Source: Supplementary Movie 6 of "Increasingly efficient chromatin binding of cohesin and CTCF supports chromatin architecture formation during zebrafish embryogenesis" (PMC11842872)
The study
The authors track single molecules of the cohesin subunit Rad21 and of CTCF in nuclei of live zebrafish embryos at several early stages, to measure their chromatin binding and movement.

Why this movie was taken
It is an example from the mobility measurements, for long-bound Rad21 at shield stage. The embryo was injected at the 1-cell stage with mRNA for HaloTag-Rad21 (labelled with JF549 dye) and eGFP-Lap2β. Left: single HaloTag-Rad21 molecules. Right: the nuclear membrane marker Lap2β. Reflected light-sheet microscopy; illumination alternates single detection frames and dark times (about 4 s) with runs of ten continuous 11.7 ms frames, so frame spacing is probably uneven; use the printed clock (0 to 41.85 s). Only tracks meeting the long-binding definition (surviving at least two long dark times) are shown, and only for their first continuous run. The caption does not explain the blue outline, dashed line or small blue circles; the outlines probably follow the nuclear border and the circles probably mark detected spots. Scale bar 5 µm.

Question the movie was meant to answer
How much, if at all, do long-bound Rad21 molecules move within the nucleus at this stage?

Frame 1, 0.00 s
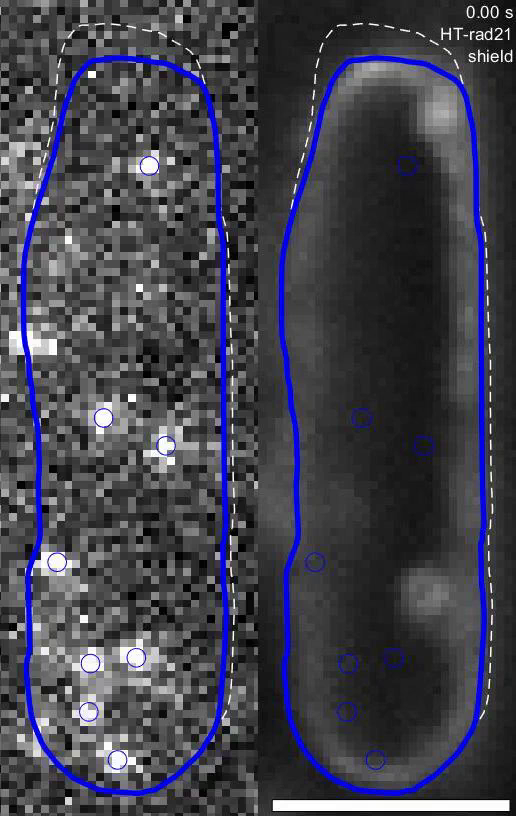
We are looking into one nucleus of a zebrafish gastrula at shield stage, about 6 hours old and past the main wave of genome activation. Rad21 is the kleisin that closes the cohesin ring around SMC1 and SMC3. In other systems, NIPBL supports cohesin's loading and loop extrusion, CTCF can halt it, and WAPL releases it; after replication, some cohesin also holds sister chromatids together. Only a sparse, dye-labelled fraction of Rad21 is seen here, so most cohesin is invisible.

The nucleus appears to be in interphase: Lap2β, an inner nuclear membrane protein, forms a largely continuous rim around a dim interior about 15 µm long and 4 µm wide. Brighter Lap2β patches inside the rim may be envelope folds. Eight Rad21 spots are circled, five of them in the lower third of the nucleus, too few to infer a preferred territory. Each is compact, as expected if a molecule barely moves during 11.7 ms. That is weak evidence alone: cohesin diffusing freely in mouse stem cells at about 1.5 µm²/s [PMC5446243] would cover only about 0.25 µm in that time and could still appear as a slightly smeared spot.

One frame cannot prove binding; that comes from the authors' survival criterion. The coming frames test whether these molecules hold their positions, jiggle with the chromatin fibre, or travel. Whole-nucleus drift must be separated from that motion.

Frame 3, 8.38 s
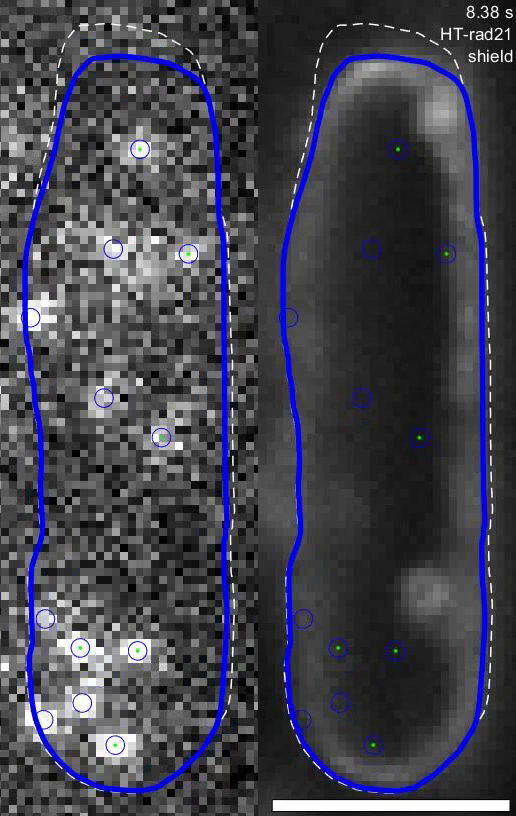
Most of the Rad21 molecules probably stay bound to chromatin through two successive dark times. Seven of the eight first spots have a close counterpart at both 4.19 s and 8.38 s, each only about 0.15–0.4 µm from where it began. Freely diffusing Rad21 would probably have crossed much of this nucleus in that time.

All seven shift toward the same nuclear end by 8.38 s, on average about 0.25 µm, and so does a bright spot on the nuclear border. Much of the movement is therefore probably drift of the whole nucleus or tissue. The same Lap2β image is shown throughout, so it cannot measure that drift. Once the shared shift is removed, roughly 0.1–0.2 µm remains, which fits jiggling with the chromatin fibre plus localization error.

The eighth molecule, near one side, is present at 4.19 s but gone at 8.38 s, through unbinding, bleaching or leaving the light sheet. Newly detected spots, including some in a previously empty stretch of the upper half, could be fresh binding or molecules entering focus. Dots now mark six spots, probably the tracks accepted as long-bound; five have been occupied since 0 s, and the sixth, near one side of the upper half, is newly detected at 8.38 s.

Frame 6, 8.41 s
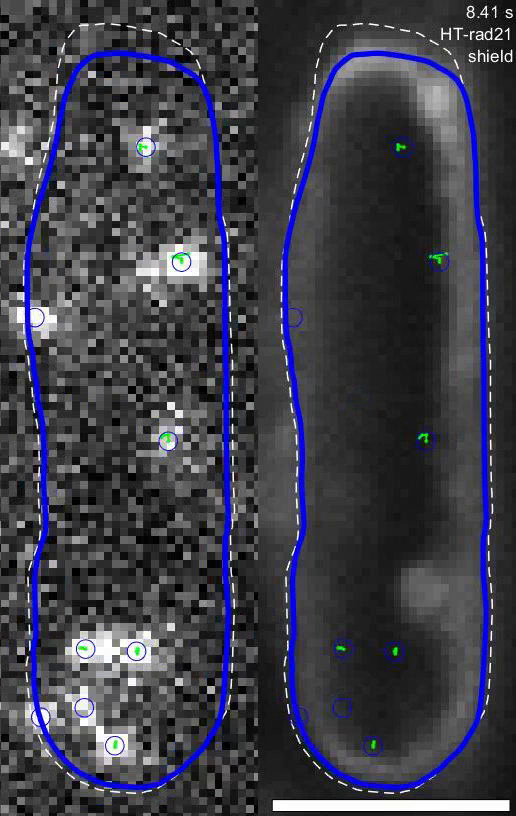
The six long-bound Rad21 molecules, now sampled in the continuous run, stay confined near their starting sites. Over about 35 ms, five end within roughly 0.15 µm, about a camera pixel or less, and their short tracks bend or double back. This fits cohesin jiggling with its chromatin fibre plus localization error, without directed travel. It is too brief to reveal loop extrusion, which elsewhere runs at about 1 kb/s.

The molecule nearest one side in the upper half apparently jumps about 0.3 µm in one step, then partly returns. Its signal is dim and smeared at that moment beside another detection, so mislocalization or a passing molecule may explain this better than real movement.

Three untracked detections disappear, and they probably differ in kind. Two were seen only at 8.38 s and could be diffusing molecules or noise. The third, near the nuclear centre, had held its site since 0 s; its signal falls over about 35 ms of continuous light and is gone at 8.41 s, so this is more likely a bound molecule that bleached, though unbinding or defocus remains possible. A new Lap2β image replaces the first one here, but the envelope images step forward independently of the clock, so that change does not report nuclear movement over these milliseconds.

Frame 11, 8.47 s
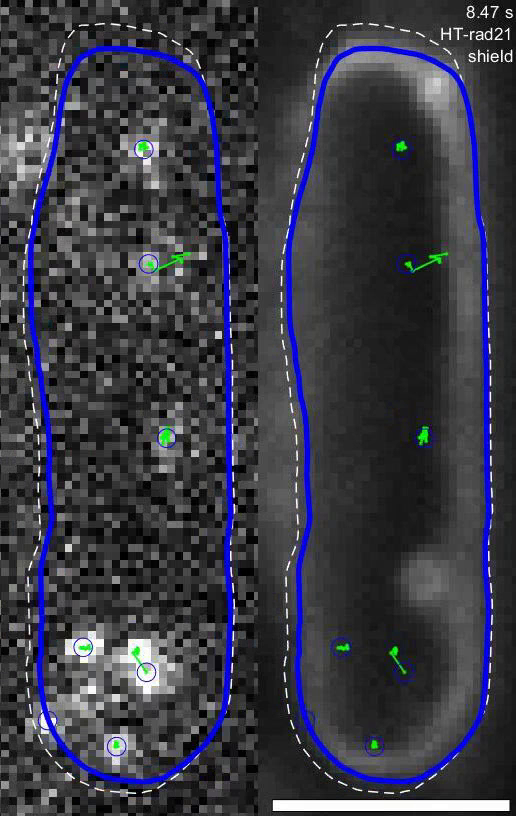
Four of the six long-bound Rad21 molecules remain tethered over these roughly 60 ms. Each ends within about 0.1 µm of where it started, and its track thickens into a small knot, as expected for chromatin-fibre jiggle plus localization error. The dim, broad one beside the nuclear centre scatters most, once shifting about 0.35 µm between frames and then returning, which its weak signal could explain.

The other two tracks each make one large step without coming back, but probably neither shows cohesin travelling. In the upper half, the track jumps about 0.6 µm at 8.44 s, just as the bright spot at its original site disappears, then stays on a dimmer spot where faint signal was already present. The first molecule probably bleached, unbound or left focus, and the track passed to a neighbour. In the lower cluster, signal broadens before the track shifts about 0.5 µm at 8.47 s, yet its original site still glows, so a second molecule probably captured the track.

Chromatin-bound histone H2B elsewhere moves only about 0.1 µm in 0.6 s [PMC10954219], far less than these steps in 12 ms. A brief release and rebinding remains possible, but such linking errors would inflate measured mobility.

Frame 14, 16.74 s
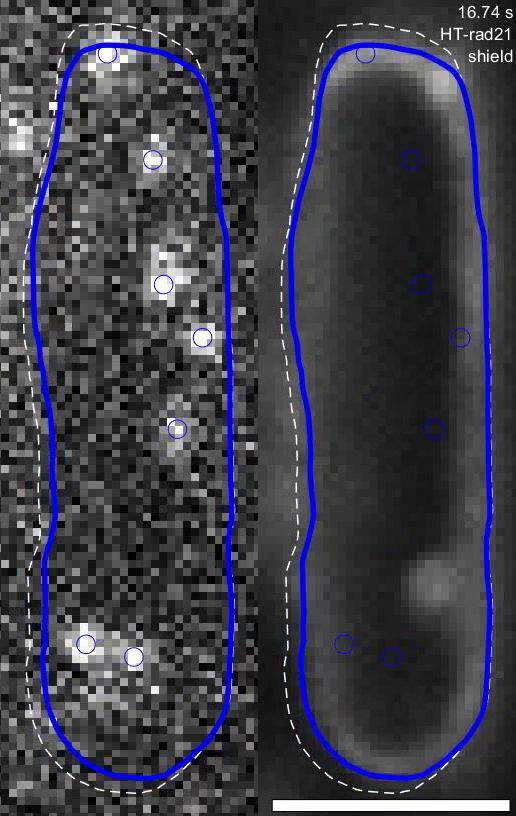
Four of the original six long-bound Rad21 molecules probably remain on chromatin through the next two dark times. At 16.74 s a spot lies within about 0.05–0.4 µm of each site occupied at 8.48 s. Identity across a 4 s gap is inferred, but repeated occupancy fits stable cohesin better than chance visits.

The lower-cluster "jump" now looks like track capture: at 8.48 s the original site is detected separately while the track moves on about 0.4 µm to a second spot. That spot is gone by 12.55 s, but the original persists. In the upper half, the neighbouring spot that took over the track also persists at 12.55 s, so it was probably a bound molecule. At 16.74 s the signal there is broader and about 0.5 µm away, so it may include another Rad21.

The molecule nearest the lower tip lasts to 12.55 s, then disappears through unbinding, bleaching or defocus. Displacements no longer share one direction: at 16.74 s the molecules near the upper end and beside the centre sit about 0.2 µm sideways from their sites in the continuous run, while the lower pair does not. That suggests slight tilting or deformation of the nucleus alongside chromatin motion. The envelope image does not advance with the clock, so it cannot settle this.

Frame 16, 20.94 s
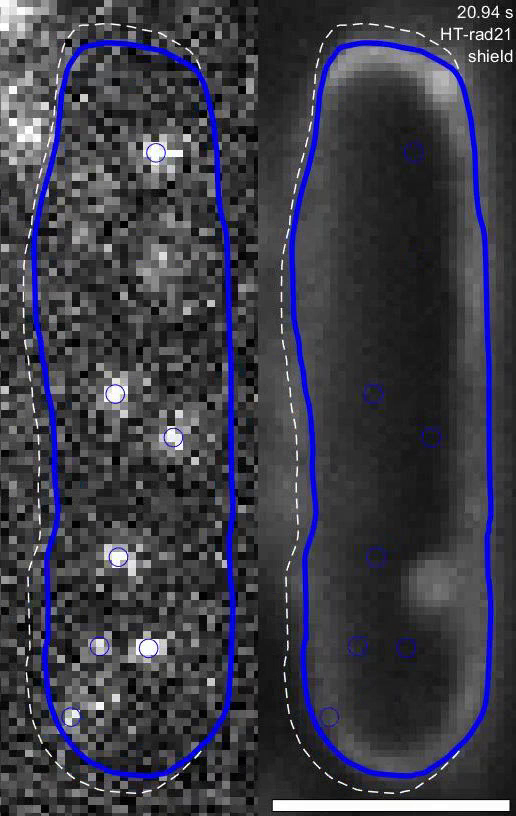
Rad21 turns over at some sites while staying at others. After another 4.19 s dark time, spots lie within about 0.1–0.4 µm of four of the seven previous sites, consistent with retained chromatin-bound cohesin. The lower pair shifts sideways the same way by about 0.3 µm while staying about 1 µm apart. The molecules near the upper end and beside the centre had already moved the same way by 16.74 s, so all four now sit roughly 0.15–0.35 µm to one side of their 8.4 s sites. Slow drift or tilting of the whole nucleus therefore explains this better than motion of one local stretch of chromatin.

The spots at the upper tip and near one side, each seen only at 16.74 s, are gone, through unbinding, bleaching or defocus. In the upper half, a spot about 0.6 µm from the broad signal fades within 12 ms, so continued binding there is doubtful.

Three new spots appear. The central one holds to about 0.05 µm over that 12 ms, as a bound molecule would. It lies about 0.3 µm from the site that emptied at 8.41 s, closer still once the shared drift is allowed for, so a dye recovering, a molecule returning to focus or new binding nearby are all possible. Another new spot moves about 0.35 µm, more like diffusing Rad21. No tracks are drawn, but persistent molecules may already have had their first run shown.

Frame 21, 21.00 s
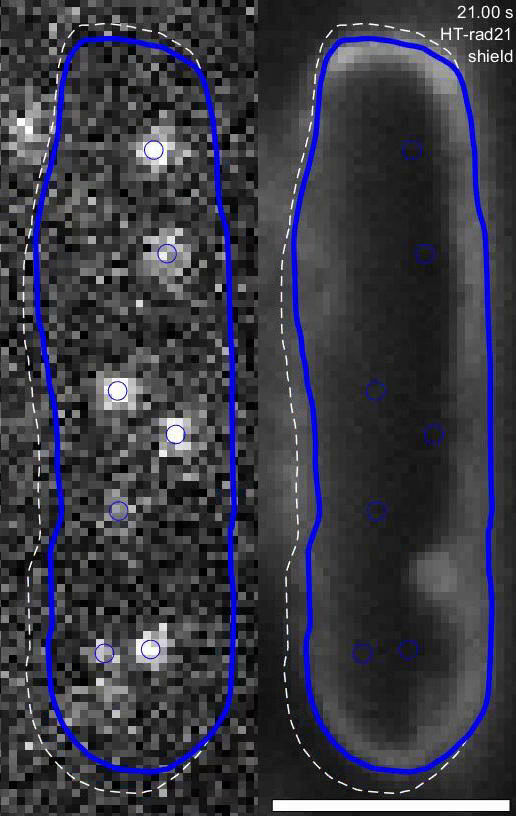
Bound and mobile Rad21 now separate within the same nucleus. One molecule below the nuclear centre travels about 1 µm in roughly 60 ms, in uneven steps of about 0.1–0.4 µm, then dims. Its neighbours shift by only 0.05–0.2 µm, so nuclear drift cannot explain this. The steps correspond to roughly 2 µm²/s, close to the 1.5 µm²/s reported for free cohesin in mouse stem cells [PMC5446243], so this Rad21 is probably unbound or only briefly bound. It need not be part of a cohesin ring: the same study suggests that most overexpressed Rad21 cannot find SMC partners, and here the tagged protein comes from injected mRNA. Its mostly one-way path could arise by chance over five steps, and it is far too fast for loop extrusion. The fading is probably movement out of focus, though bleaching remains possible.

The molecules near the upper end, at the centre and beside it each finish within about 0.1 µm of their starts, as chromatin-tethered Rad21 should. In the upper half, the spot I doubted reappears and stays within about 0.3 µm, so it was probably only dimming below detection; a bound molecule near the edge of focus would fit. The brighter molecule of the lower pair holds its site, while the dimmer one slips in and out of detection at the same place. Nearer the lower tip, detections come and go without a stable site.

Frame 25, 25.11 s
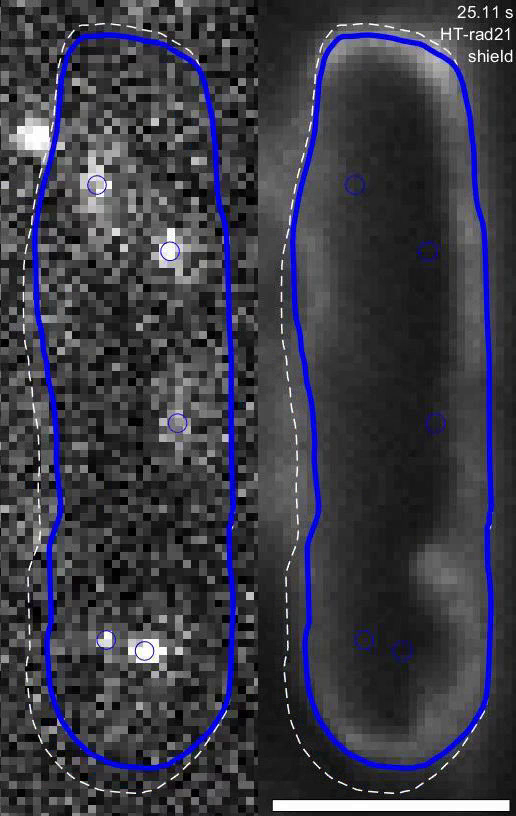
Rad21 at two stable sites is lost across the 4 s dark time, while other sites stay occupied. The molecules near the upper end and at the nuclear centre hold within about 0.1–0.2 µm to the end of the continuous run, then are missing at 25.11 s. Bleaching needs light, so a loss across darkness favours unbinding or defocus, although bleaching during an exposure remains possible. Lap2β's patch now stretches toward the envelope, so the nucleus is deforming slightly or moving through the light sheet. The envelope images cannot be dated exactly, so whether that carried these molecules out of focus is a guess.

In the upper half, Rad21 wanders within about 0.25 µm and is brighter after the dark time, supporting a bound molecule returning toward focus. The lower pair persists with shifts of about 0.1–0.3 µm. Its dimmer member drops out and reappears at the same site during the run, as a stably bound molecule near the detection limit would. The remaining central-region signal and a new upper one are smeared, so binding there is uncertain.

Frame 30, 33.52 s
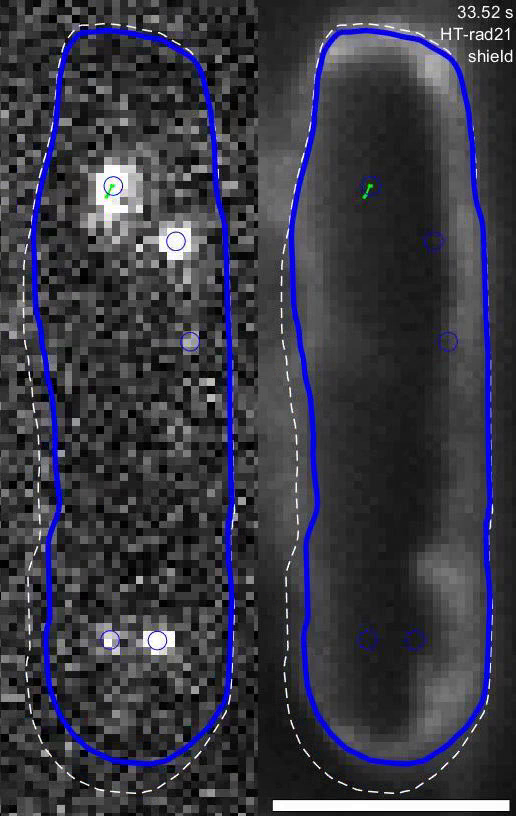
Cohesin holds on at three sites: over 8.4 s, Rad21 in the upper half and in the lower pair shifts only about 0.1–0.35 µm, and the lower two stay 0.8–1 µm apart. Their missing tracks do not argue against binding, because the first runs were probably shown earlier.

A newly shown long-bound track starts near the upper end, where I doubted binding. Smeared signal lingered there across two dark times, then sharpened and brightened strongly within about 25 ms. One dye could brighten by entering focus, but this spot is much wider than its neighbour, so several Rad21 molecules may overlap. The track's 0.3 µm displacement comes mostly in one step and may therefore reflect a shifting centre of mixed signals rather than one molecule moving.

The central smeared signal survives to 29.30 s, then fades, perhaps a bound molecule below focus. Faint detections near the nuclear edge last only one or two frames, too briefly to show binding.

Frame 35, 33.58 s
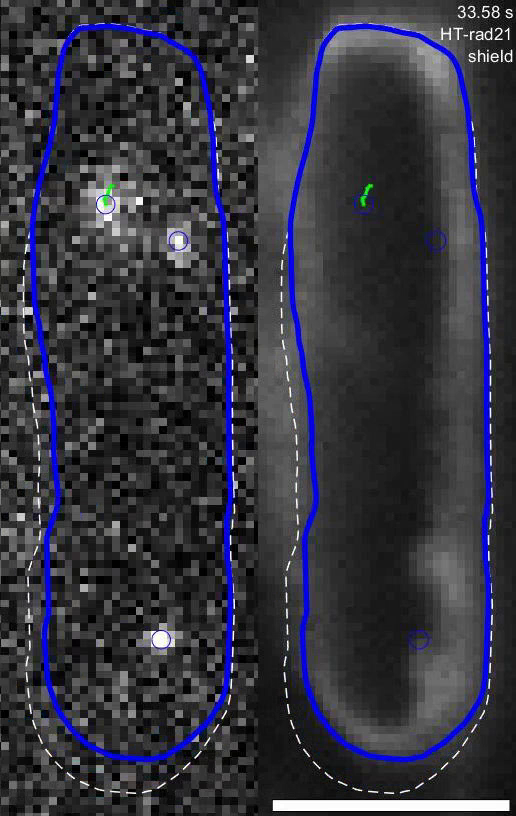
The newly shown long-bound track probably still marks Rad21 tethered to chromatin, not cohesin travelling. Over 60 ms its position moves about 0.4 µm, but this mostly reverses the earlier 0.3 µm step and ends within roughly 0.15 µm of the track's start. The return coincides with fading of the broad signal, which supports my idea of overlapping molecules: one probably brightened and pulled the fitted centre aside, then dimmed by bleaching, leaving focus or diffusing away. One molecule springing back on its chromatin fibre remains possible, though its neighbours show no such excursion.

In the upper half and at the brighter lower site, Rad21 shifts about 0.1 µm or less, so the chromatin and nucleus are nearly still on this timescale. The dimmer lower molecule is last detected at 33.56 s. Bleaching is plausible under continuous light, but it has vanished and returned before. The faint spot near the nuclear edge at mid-length is detected in four successive frames, from 33.51 to 33.54 s and within about 0.3 µm, before disappearing, still too briefly to establish stable binding.

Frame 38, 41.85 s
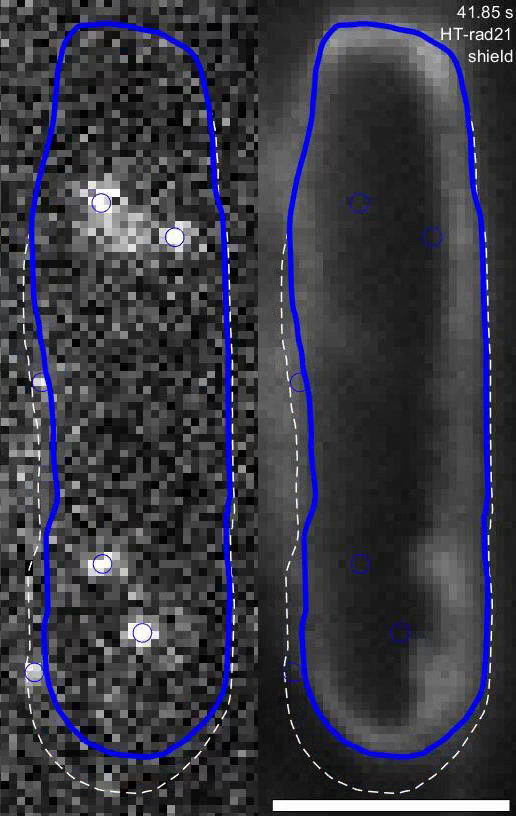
Rad21 stays at the three sites followed since 33.58 s through two more dark times, so stable binding still looks likely, though identity across each gap is inferred. At the brighter lower site it shifts under 0.1 µm by 37.66 s, then about 0.4 µm by 41.85 s. The molecule of the upper two nearer the envelope moves about 0.2 µm, then barely at all. This uneven displacement fits local chromatin motion or slight nuclear deformation better than rigid drift, unless a different molecule now occupies the lower site. The same Lap2β image is shown throughout, so the envelope cannot decide between these.

The long-bound track's signal rebrightens and springs back about 0.3 µm at 33.59 s, which weakens bleaching as the cause of its dimming. By 41.85 s it spreads toward its neighbour, further supporting overlapping or moving Rad21 molecules.

A new lower-half Rad21 spot, about 1.7 µm from the stable lower site, may be fresh binding or entry into focus; one frame cannot decide. Signal outside the nucleus does not report binding here.

Overall, long-bound Rad21 is mostly confined to about 0.1–0.2 µm during continuous runs and shifts a few tenths of a micrometre over seconds, part of it drift shared by the whole nucleus.

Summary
Tagged Rad21 is seen both bound to chromatin and diffusing; the bound molecules probably report cohesin, while mobile ones may be cohesin or Rad21 without SMC partners. In this shield-stage nucleus, seven of eight Rad21 spots seen at 0 s had close counterparts through 8.38 s. Six tracks accepted as long-bound then appeared in the 8.4–8.5 s run. Four stayed knotted near their starts; two made 0.5–0.6 µm jumps that probably came from linking to neighbours. An untracked molecule at the centre, in place since 0 s, faded under continuous light by 8.41 s.

By 16.7–25.1 s some sites had emptied, through unbinding, bleaching or defocus, while others stayed occupied. One untracked molecule travelled about 1 µm in 60 ms at 21.0 s, at roughly 2 µm²/s, as unbound Rad21 would. A seventh track appeared at about 33.5 s on a broad signal that probably contains several molecules. The lower pair was detectable until about 33.5 s, and its brighter site until 41.85 s, if each gap joins the same molecules.

Slow nuclear drift was substantial: from the first to the last Lap2β image both ends of the rim shift about 0.65–0.85 µm the same way, and four Rad21 sites moved sideways together by about 0.2–0.35 µm between the 8.4 s and 21 s runs. Envelope images are spread evenly over the frames rather than following the clock, so their changes cannot be timed against single Rad21 events.

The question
Partly. Long-bound Rad21 moves, but little: at 8.38–8.48 s, four of six tracks scatter by only about 0.03–0.1 µm in each direction around a fixed site, close to what localization error alone could give. Larger steps, in two tracks there and in the seventh at 33.49–33.59 s, are probably linking errors or overlapping molecules. Over seconds, spots shift a few tenths of a micrometre, but much of this is nuclear drift: between 0 and 41.85 s the lower site moves about 0.5 µm along the nucleus's drift. I see no sustained directed travel, and runs of 0.1 s are too short to detect extrusion. One nucleus gives no diffusion coefficient or stage comparison, and selecting long-bound tracks favours confined molecules.

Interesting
First, the lower two Rad21 sites stay about 0.8–1.1 µm apart from 0 to 33.5 s while both shift. Distant sites make much of the same sideways shift, so nuclear drift is the simpler explanation; one coherently moving chromatin region remains possible. Confidence in coherent chromatin motion is low. Test: subtract nuclear motion, then compare pair correlations with distance, using labelled histone H2B.

Second, the broad signal near the upper end brightens at about 33.5 s, fluctuates and spreads by 41.85 s. It could be locally clustered cohesin, or chance overlap and out-of-focus molecules. Confidence is low. Test: sparser labelling, bleaching-step counting and two-colour imaging with CTCF.

Third, a rounded Lap2β patch inside the lower nucleus lengthens and joins the rim in the second half of the movie. It may be an envelope fold reshaping, perhaps moving nearby chromatin, or the nucleus shifting through the light sheet. I am confident of the change, not its cause or exact time. Test: fast volumetric Lap2β imaging with labelled chromatin, with and without cytoskeletal inhibitors.

